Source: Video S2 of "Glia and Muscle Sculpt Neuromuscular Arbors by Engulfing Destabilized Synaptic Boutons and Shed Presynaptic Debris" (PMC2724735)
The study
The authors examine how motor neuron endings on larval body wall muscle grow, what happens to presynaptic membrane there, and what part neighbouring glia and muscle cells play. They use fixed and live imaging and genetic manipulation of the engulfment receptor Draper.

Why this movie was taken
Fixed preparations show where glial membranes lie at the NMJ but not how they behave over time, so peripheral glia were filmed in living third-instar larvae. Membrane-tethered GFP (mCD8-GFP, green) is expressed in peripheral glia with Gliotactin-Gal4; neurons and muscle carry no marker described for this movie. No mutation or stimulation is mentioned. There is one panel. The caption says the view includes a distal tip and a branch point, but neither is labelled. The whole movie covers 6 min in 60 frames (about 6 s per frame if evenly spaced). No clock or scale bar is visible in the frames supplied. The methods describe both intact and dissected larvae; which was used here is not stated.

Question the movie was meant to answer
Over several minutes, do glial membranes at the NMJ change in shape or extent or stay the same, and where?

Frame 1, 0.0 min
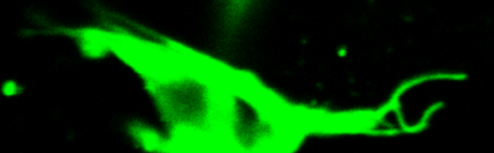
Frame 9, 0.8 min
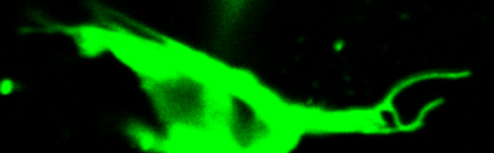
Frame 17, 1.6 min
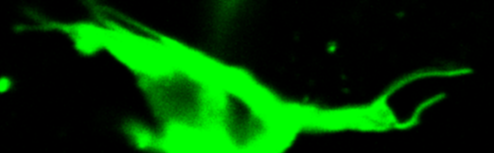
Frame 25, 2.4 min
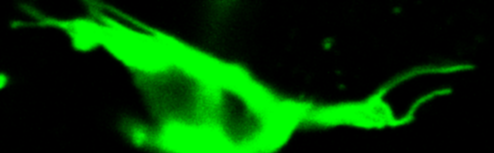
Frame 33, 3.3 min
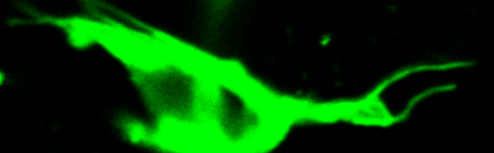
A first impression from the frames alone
Fast growth passes from the arched process to the hooked process around the time the fork closes. Relative to drifting landmarks, the arched tip makes its quickest advance in the first minute and then slows, whereas the hooked tip advances slowly at first and speeds up at about 1.5 to 2.5 min, just after the last gap disappears. One glial tip may share a limited pool of membrane or actin, or the finished web may change how tension or membrane reaches the hooked branch. Coupling is inference from one event; chance timing and focus drift are real alternatives.

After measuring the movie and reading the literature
One glial tip speeds up; hand-off unproven
In one living fly larva, one of two finger-like glial extensions about doubled its speed as a gap at their fork filled in, but the other had already eased off and did not detectably slow then, and the whole tissue began moving faster at the same moment, so a hand-off of growth is not shown.

What could not be tested comes first. There is one fork, one pair of tips and one movie; no other movie of the paper shows glia. Ablation, other forks, depth and a tissue marker are missing, so any cause is untested.

Peripheral glia send thin fingers (gliopods) over larval muscle. Two leave one fork, whose small gap fills with membrane. The first reader proposed that fast growth passes from the arched to the hooked finger as the gap closes.

The speed descriptions are partly right. The gap shrinks from the first frame and is gone by frame 15, about 1.4 min. The hooked tip goes from about 5 to 10 px/min, breaking at 1.30 min (1.15-1.5), a gain of 5.5 (2.1-9.0). Path and arc length agree, though measured from the loop's bottom the gain is smaller. A permutation test gives p = 0.022, a looser one 0.19. The gain survives matched focus. The far-left filament, which my first attempt mistracked, extends at most 2.2 px/min with no step-up at closure. The hook stays fast to the end rather than bursting. The arch is fastest in the first 0.8 min, largely through one step, and this slowing is not statistically secure.

The hand-off is not supported. The arch eases off at about 0.65 min, before the hook's gain, and shows no detectable loss at closure: +0.3 (-2.9 to 4.0). But a shared limit is not excluded. Against all earlier frames the arch change is -1.4 (-5.4 to 2.4), the summed speed shows no lasting rise, and the tip-to-tip correlation (0.00, -0.53 to 0.68) is uninformative. At matched focus the arch also slows over the longer run.

An overlooked coincidence weakens any reading based on closure. The field's vertical drift speeds up at 1.35 min in all seven landmarks, with no lag from the hook (0.0, -0.2 to 0.2), and hook speed follows it (r 0.73). Near and far landmarks give nearly the same hook speed, and horizontal drift has no matching break, but local tilt or tissue relaxation could contribute.

The source paper already reports gliopod extension at the tip and spreading at the branch point, without kinetics in the passages read; Figures 5 and S2 are not time series. Competition among sibling branches is an existing idea for neurites. What remains is one tip, 1 of 2, speeding up for an undetermined reason: ordinary gliopod dynamics of low interest.

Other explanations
1. Movement, tilt or stretch of the preparation contributes to the apparent or real hook acceleration (about 30%). For: shared break at zero lag, r 0.73 with drift, declining focus. Against: near and far landmarks give the same hook speeds (dots 5.5 to 10.8, knob 4.6 to 9.9); gain is mainly in x, where drift has no break at 1.35 min; far filament unaffected; matched focus. Local tilt cannot be excluded in one plane.
2. Fork closure releases membrane or tension to the hook alone (about 12%). For: timing; 0.9% of permuted traces match size and time. Against: one event, gradual closure, simultaneous drift change.
3. Shared limited pool, growth passing from arch to hook (about 10%). For: opposite long-run trends and a roughly constant sum. Against: the arch eases off before the hook gains, no detectable loss at closure, no step anticorrelation. Not excluded: the wider comparison allows an arch loss of up to 5.4.
4. Focus or threshold artefact alone (about 3% for the hook). The arch's apparent drop at frame 32 is largely this: 4.1 px at threshold 60, 1.6 px at threshold 15.

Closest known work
Nearest: PMC2724735 (source, passages opened): same movie; reports gliopod extension at the tip and spreading at the branch. Left as new: only the kinetics of one tip, from one fork.
PMC3911915 (opened, passages): model of sibling neurite branches competing for tubulin, including growth with retraction of neighbours; the same idea as a hand-off, but in neurons, and no retraction of a sibling is shown here.
PMC3362601 (opened, passages): live larval NMJ glial processes matched to synaptic growth; developmental scale, no minute-scale tip speeds in the passages read.
PMC12638043 (opened, passages): peripheral glia in activity-induced remodelling; no gliopod kinetics in the passages read.
PMC3240471 (abstract only): resource competition between neurites, a model.

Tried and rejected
CORRECTED since the first version: (a) the far-left filament control in a check had tracked the edge of the knob, which is itself a landmark, so it was circular; a check exposed this and a check replaces it with the true filament. (b) The claim that summed growth rises to about 17 came from a smoothed peak and is withdrawn; windowed sums show no lasting rise. (c) The claim of demonstrated independence is withdrawn; the correlation intervals are too wide. (d) Movement raised from 15% to 30%.
Other rejects: phase correlation for drift (saturation); arch arc length from the bay apex (mixes in web closure); arch speeds at 3.1 min and the last frame (focus, threshold, tracing); a single arch break near 2.2 min (CI 1.3-3.5). Many tests were run on one trace, so p values are descriptive.

